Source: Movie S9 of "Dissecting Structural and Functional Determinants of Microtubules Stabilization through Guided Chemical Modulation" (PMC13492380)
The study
The authors compare paclitaxel and related microtubule-stabilizing compounds, asking how they affect microtubule structure, motor-driven transport and Tau binding.

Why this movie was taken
It belongs to a set tracking transport in live, undifferentiated human SH-SY5Y neuroblastoma cells treated with vehicle or drug. If S9, the drug is Flutax-2 (FTX2), a fluorescent paclitaxel derivative (2.5 µM in the text, 1 µM in the methods), and the probe is Cy5-KBP, a peptide that binds kinesin-1 light chain (anterograde transport). The sister probe, Cy5-DBP, binds dynein light chain. Red is presumably Cy5; the grey background appears to be transmitted light. Single panel, confocal, two-layer z-stacks about every 1.8 s for 3 min; printed clock 00:00 to 02:59 (min:s). Scale bar 10 µm.

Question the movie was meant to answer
How do the probe-labelled particles move in drug-treated cells, how far and how fast?

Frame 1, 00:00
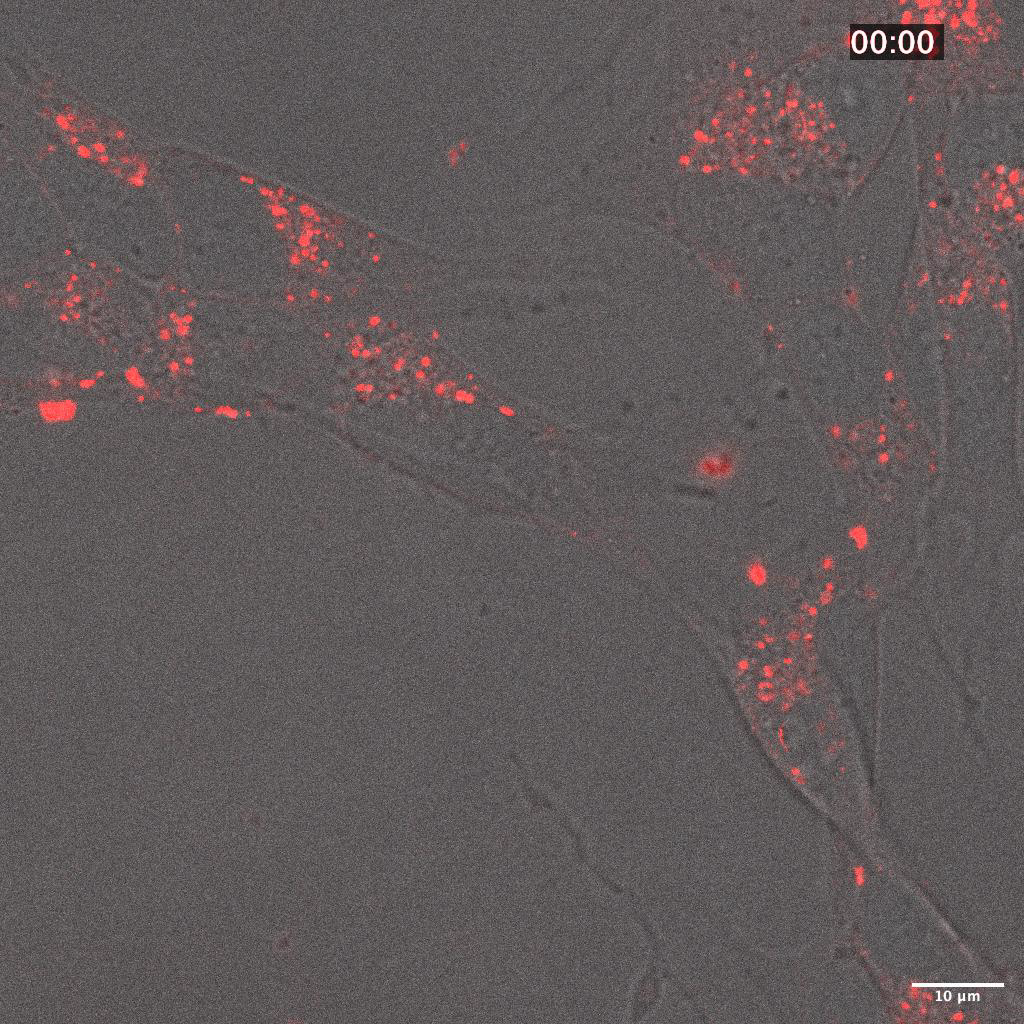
These SH-SY5Y neuroblastoma cells move membrane-bound cargo along microtubules. In other work, kinesin-1 carries cargo mostly toward microtubule plus ends, generally outward, and dynein carries it back toward the minus ends near the cell centre; one vesicle often holds both motors, so it can pause and reverse. The probe here is probably Cy5-KBP, which binds kinesin-1 light chain, and the drug probably Flutax-2, which, like paclitaxel, binds β-tubulin in the microtubule lumen and stabilizes the lattice. The experiment asks whether motors still carry cargo quickly and far on those drug-bound tracks.

At the start, the cells hold most of the probe in discrete bodies up to about 1 µm across, with only faint diffuse signal. That suggests vesicles, probably endosomes or lysosomes, rather than free motor-bound peptide, although clustered cargo is also possible. The vesicles crowd in the cell bodies beside probe-poor areas that are probably nuclei, as expected where dynein gathers endolysosomes. A few lie along cell margins and in the narrow process below the lower-right cell, where long runs would be easiest to follow. The largest bright masses may be probe aggregates. One still frame cannot show which vesicles are moving, or in which direction.

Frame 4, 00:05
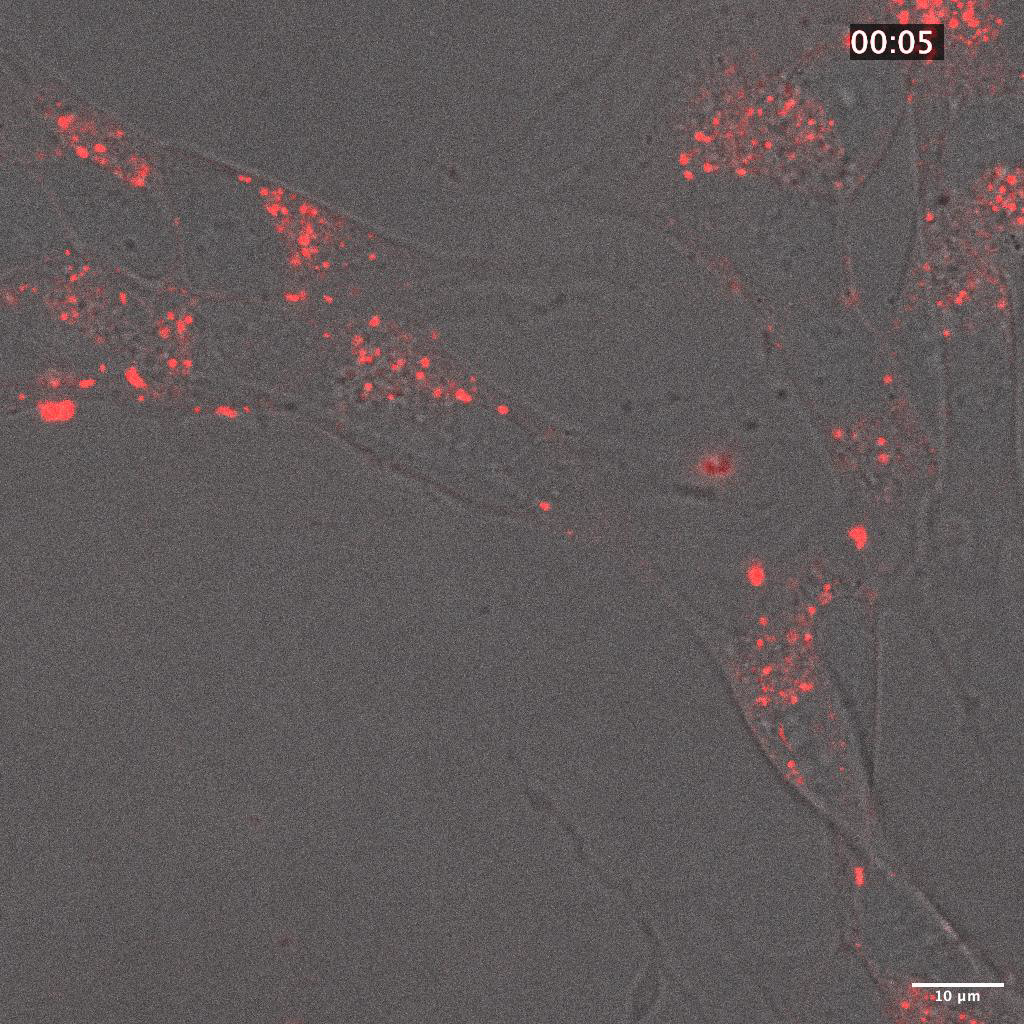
Over these five seconds, the cells keep most of their probe-bearing vesicles nearly in place, while a few are carried or shifted locally. In the left-hand cell whose vesicles line its upper margin, one vesicle below the main cluster starts about 2.7 µm from its neighbour and touches it by 00:05. It closes most of that gap in the last few seconds, at about 0.5 µm/s, fast enough for motor transport, although one short step cannot separate kinesin from dynein or rule out a tethered swing.

In the lower-right cell, one probe-bearing body between the cluster and the narrowing end is drawn out into a slender strand 2–3 µm long. It may be a membrane tubule under tension, or several vesicles in a line. A vesicle also brightens at the margin of the long, tapering cell extension, faint about two seconds earlier and distinct now. It may have run in along the margin or risen into the thin imaged slice, so its track is uncertain. The bright body in the narrow process and the largest masses stay put, consistent with tethered cargo or aggregates. The drug's effect cannot be judged without vehicle-treated cells.

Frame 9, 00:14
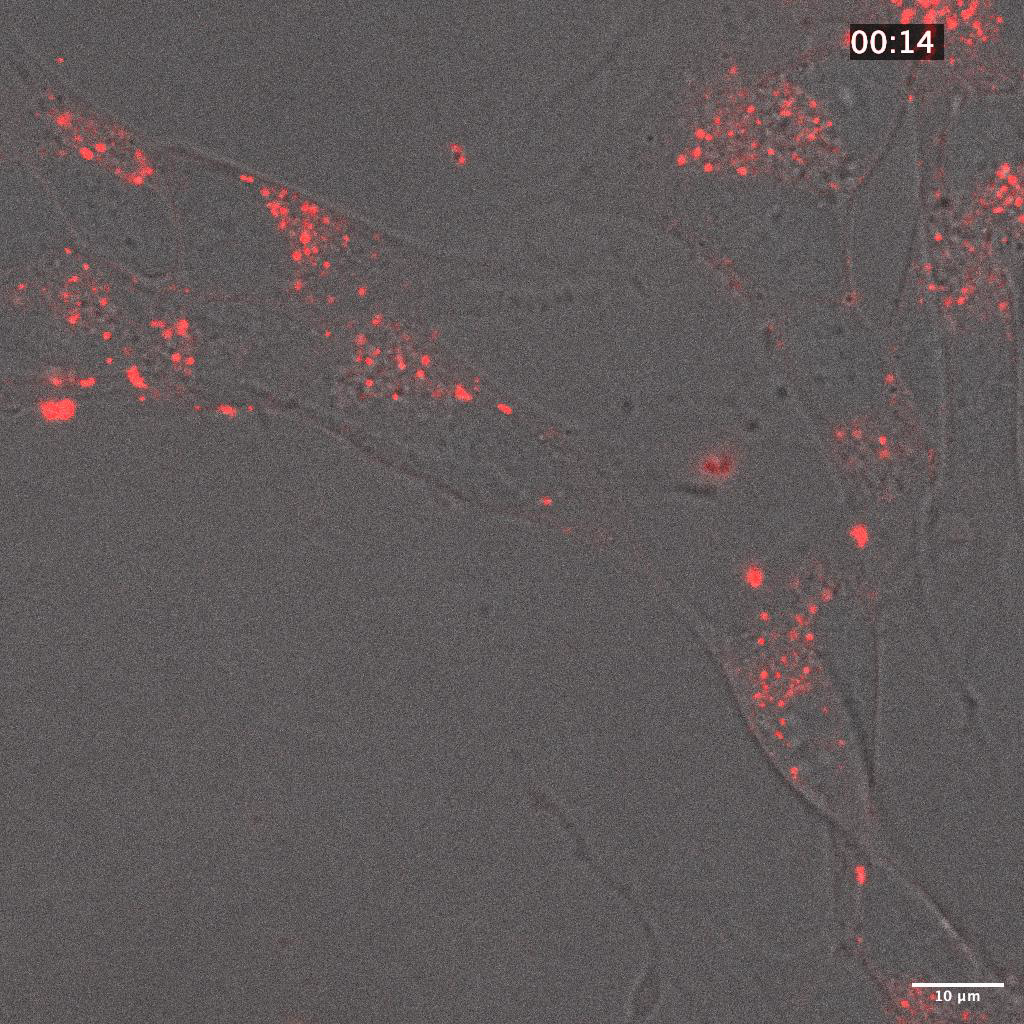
The cells still hold most probe-bearing vesicles in short, local motion, and no sustained run can be followed. The clearest change is in the lower-right cell: the slender body between the cluster and the narrowing end shortens, and by 00:10 two round spots lie about 2 µm apart in its place. A membrane tubule may have been pulled until it broke, since in other cells opposing motors stretch endosomal membranes and support fission (PMC4021352). Two vesicles simply parting would look the same.

In the left-hand cell whose vesicles line its upper margin, the touching pair below the main cluster is reduced to a single small round spot that shifts about 1 µm toward the cluster. The two now overlap, or one partner left the focal slice.

Small bright particles also flit just beyond the upper-left cell's edge. One covers about 4 µm by 00:14, but it lies at or outside the cell margin and wanders without a line, so it is probably drifting in the medium rather than riding a microtubule. A ragged particle, seen at the start and again from 00:12, is likewise outside the cells and probably debris. The vesicle at the extension's margin stays within about 1 µm, which weakens the idea that it was on a sustained run. The body in the narrow process also stays put.

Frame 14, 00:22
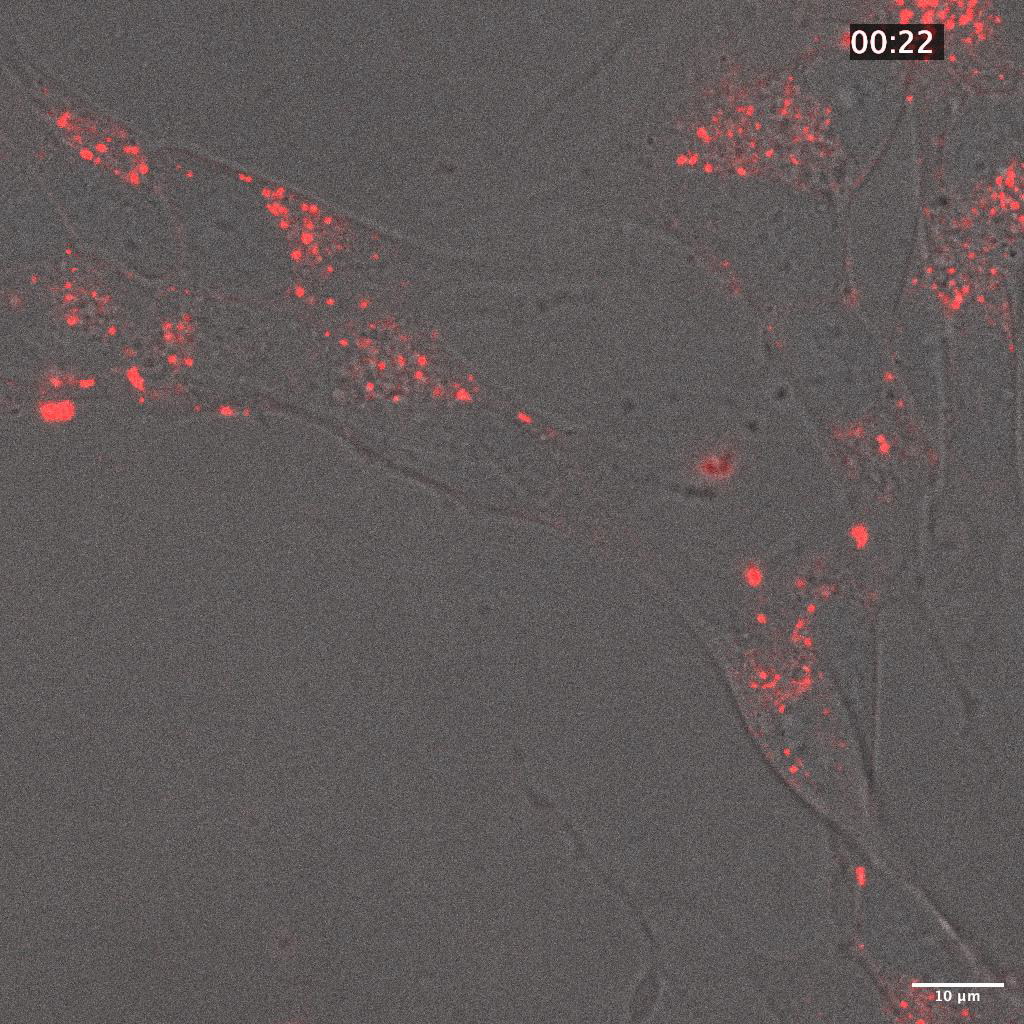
Two vesicles now give the clearest directed moves so far. In the cell near the centre of the left-hand group, an elongated vesicle just beyond the main cluster hardly moves at first, then travels about 2 µm farther out toward the tapering end, with its longest step in the last two seconds. It averages roughly 0.3 µm/s over the interval and does not reverse within it, which suits a motor-driven run after a pause. The outward direction fits kinesin-1, but dynein remains possible without knowing the local microtubule polarity.

In the upper-left cell, a small vesicle sets off at about 00:19 along the outer side of the cluster, toward the cell's taper, and covers nearly 2 µm by 00:22. That is about 0.5 µm/s, well within the range of microtubule motors. Neither speed says anything yet about the drug.

Most vesicles in the clusters stay local, as does the bright body in the narrow process. The small vesicle at the extension's margin disappears within a few seconds, and two spots appear beside the upper-left cluster without a traceable approach; all three probably crossed the focal slice. The ragged extracellular particle turns, drifts and fades, supporting debris.

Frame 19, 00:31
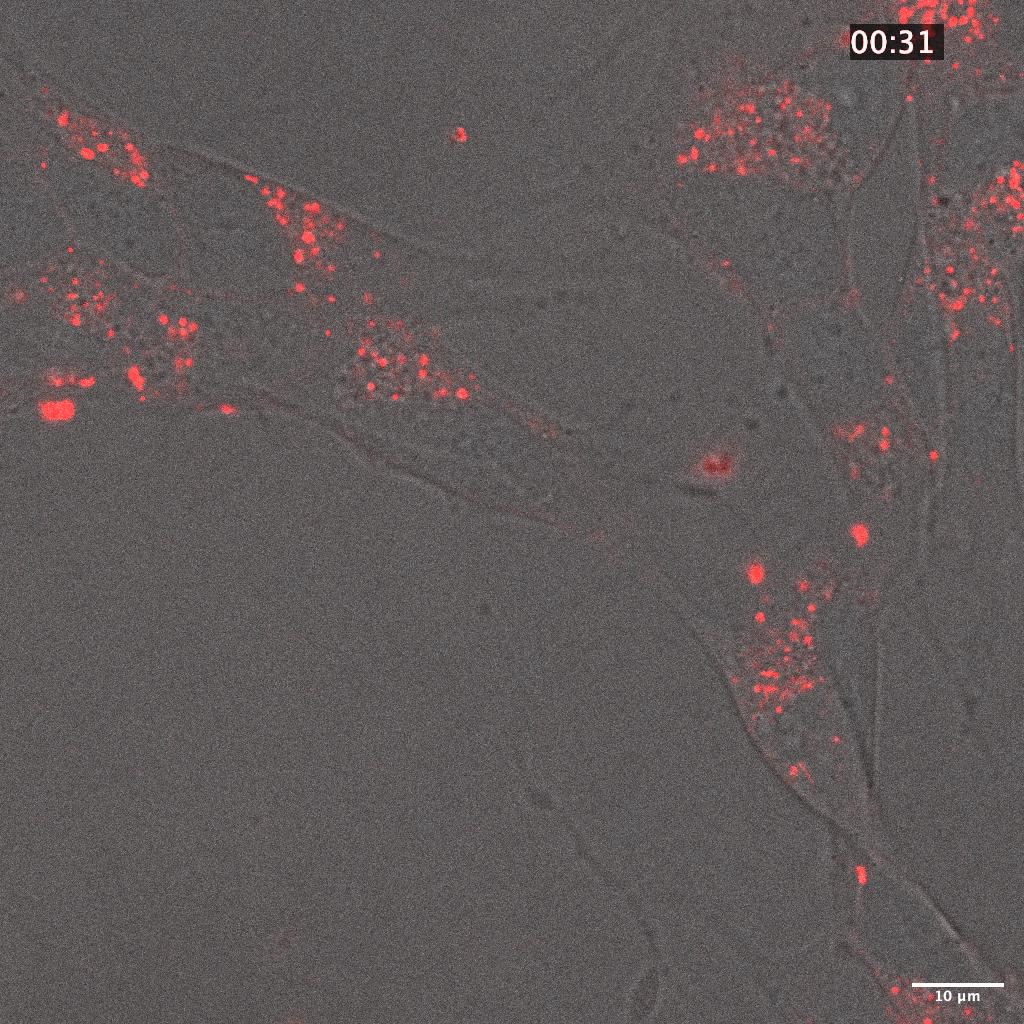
Probe-bearing vesicles still move in bursts, and their runs slow or end within a few micrometres. The elongated vesicle that had been heading outward in the central cell of the left-hand group advances perhaps another 0.5 µm by 00:24, then is lost. It probably left the thin focal slice, so its run length is only a minimum. The small vesicle in the upper-left cell keeps going along the outer side of its cluster, another 1.5–2 µm toward the taper by 00:31. Its pace falls to about 0.2 µm/s, as expected if drag, tethers or opposing motors slow it.

At the edge of the small cell beside the long right-hand process, a vesicle appears around 00:28, shifts roughly 1.5 µm along the margin by 00:29, then holds still. That step, near 0.8 µm/s, suits a motor-driven burst, but one step cannot identify kinesin or dynein.

In the left-hand cell, the small cluster loosens as neighbouring vesicles shift by about 1 µm, consistent with brief motor pulls or cytoplasmic jostling. The bright body in the narrow process remains tethered or stalled. The ragged particle outside the cells comes back into focus and has drifted, as debris would.

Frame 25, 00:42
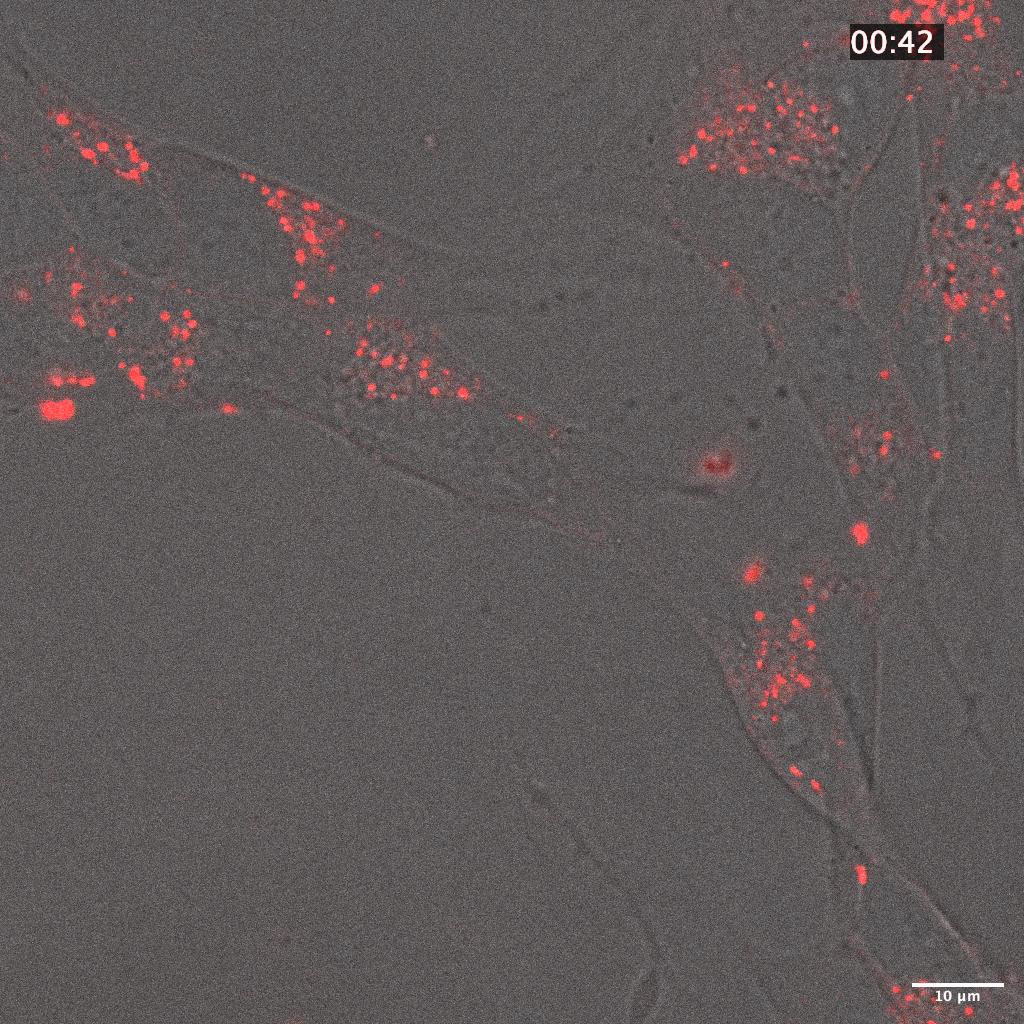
The cells still move their probe-bearing vesicles in short displacements rather than long runs. In the lower-right cell, the body near the narrowing end stretches at 00:31–00:33 and then divides into separate spots. The outer one draws away step by step, from about 1.3 µm at 00:35 to nearly 3 µm by 00:42, toward the process. The gradual widening supports real outward transport, perhaps by kinesin-1, over a spot merely entering focus.

In the central cell of the left-hand group, a vesicle becomes visible by 00:35 in the taper, close to where the outward-moving one was lost. It holds still until 00:40, then moves about 1.5 µm toward the cell body by 00:42. It could be the same vesicle reversing after a pause, as cargo carrying both motor types does in other work (PMC10662051), though the gap leaves its identity open. Another vesicle brightens between the two left-hand clusters and shifts by only about 1 µm.

The vesicle at the small cell's edge remains almost still after its earlier burst, as does the body in the narrow process, consistent with stalling or tethering. The extracellular particle drifts, changes shape and fades, strengthening the debris interpretation.

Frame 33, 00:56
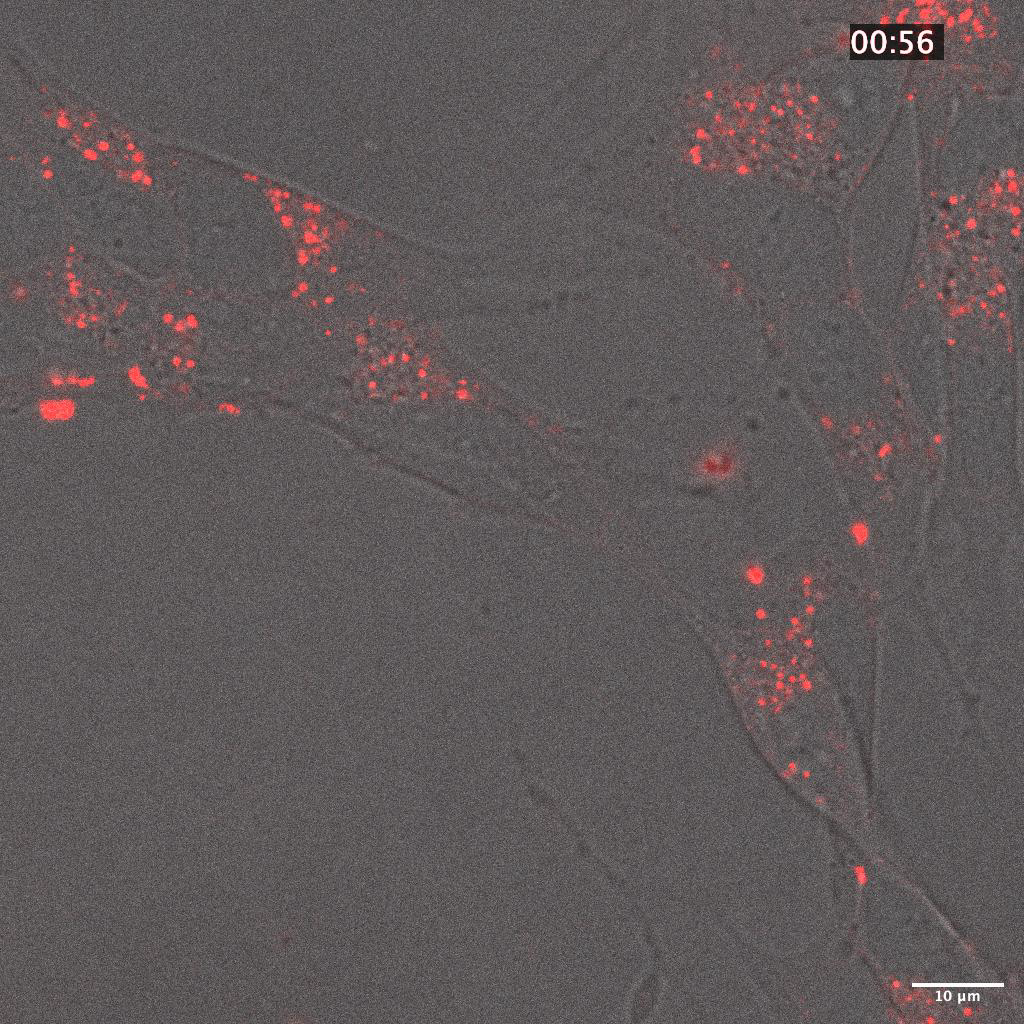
The upper-left cell provides the clearest traceable run of this interval. A vesicle beside its main cluster at 00:44 moves progressively away, covering about 3 µm by 00:56. It averages roughly 0.25 µm/s, with its fastest visible stretch around 00:47–00:51 and slower advance afterward. A burst followed by slowing suits motor transport, perhaps by kinesin-1, but the local microtubule polarity is unknown. A second spot lies beside it from about 00:47, touches it at 00:49 and stays behind.

Two other vesicles move back. In the central cell of the left-hand group, the inward-moving vesicle goes another 1.8 µm toward the cell body by 00:43, about 1 µm/s, then fades. At the small cell's edge, the paused vesicle starts again after 00:52 and returns about 1.7 µm, almost to where it first appeared. The same cargo therefore moves both ways along that margin, as expected if it carries opposing motors or is drawn back by a tether.

In the lower-right cell, the outer body reaches about 3.6 µm from its neighbour at 00:47, stretches and divides. One product comes back toward the cluster, while a fainter one ends about 1.5 µm farther out.

The body in the narrow process stays fixed, as do the largest masses.

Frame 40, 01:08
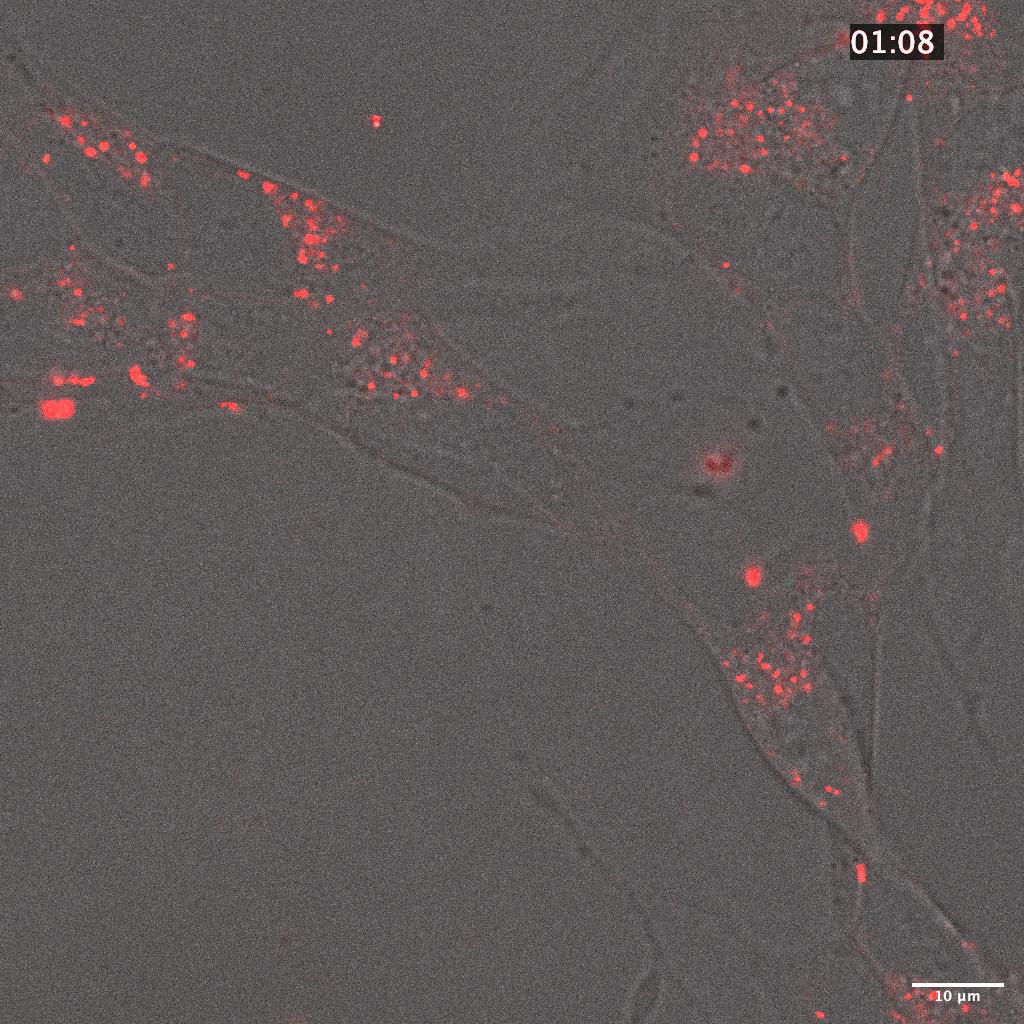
The lower-right cell probably sends a vesicle outward again. Of the spots near its narrowing end, the outer one shifts roughly 2.5–3 µm toward the process, mostly by 01:05, and then slows. That averages about 0.3 µm/s and fits a motor-driven burst, perhaps by kinesin-1. The longest step, about 2 µm around 01:00, would exceed 1 µm/s if it is one vesicle, but closely spaced neighbours leave the identification uncertain.

In the upper-left cell, the leading vesicle of the earlier run moves perhaps another 1.5 µm by 00:59, pauses, and is lost after 01:05. Its follower stays nearly still, so the two are not moving as one cargo. At the small cell's edge, the vesicle turns round once more: it slides about 1.2 µm back along the margin by 01:03, then waits. Repeated travel over one stretch suits opposing motors taking turns on a single track, or an elastic tether.

A spot that appears between the left-hand cells by 01:05 has no traceable approach, and then barely moves; it probably entered focus. The body in the narrow process and the largest masses remain fixed.

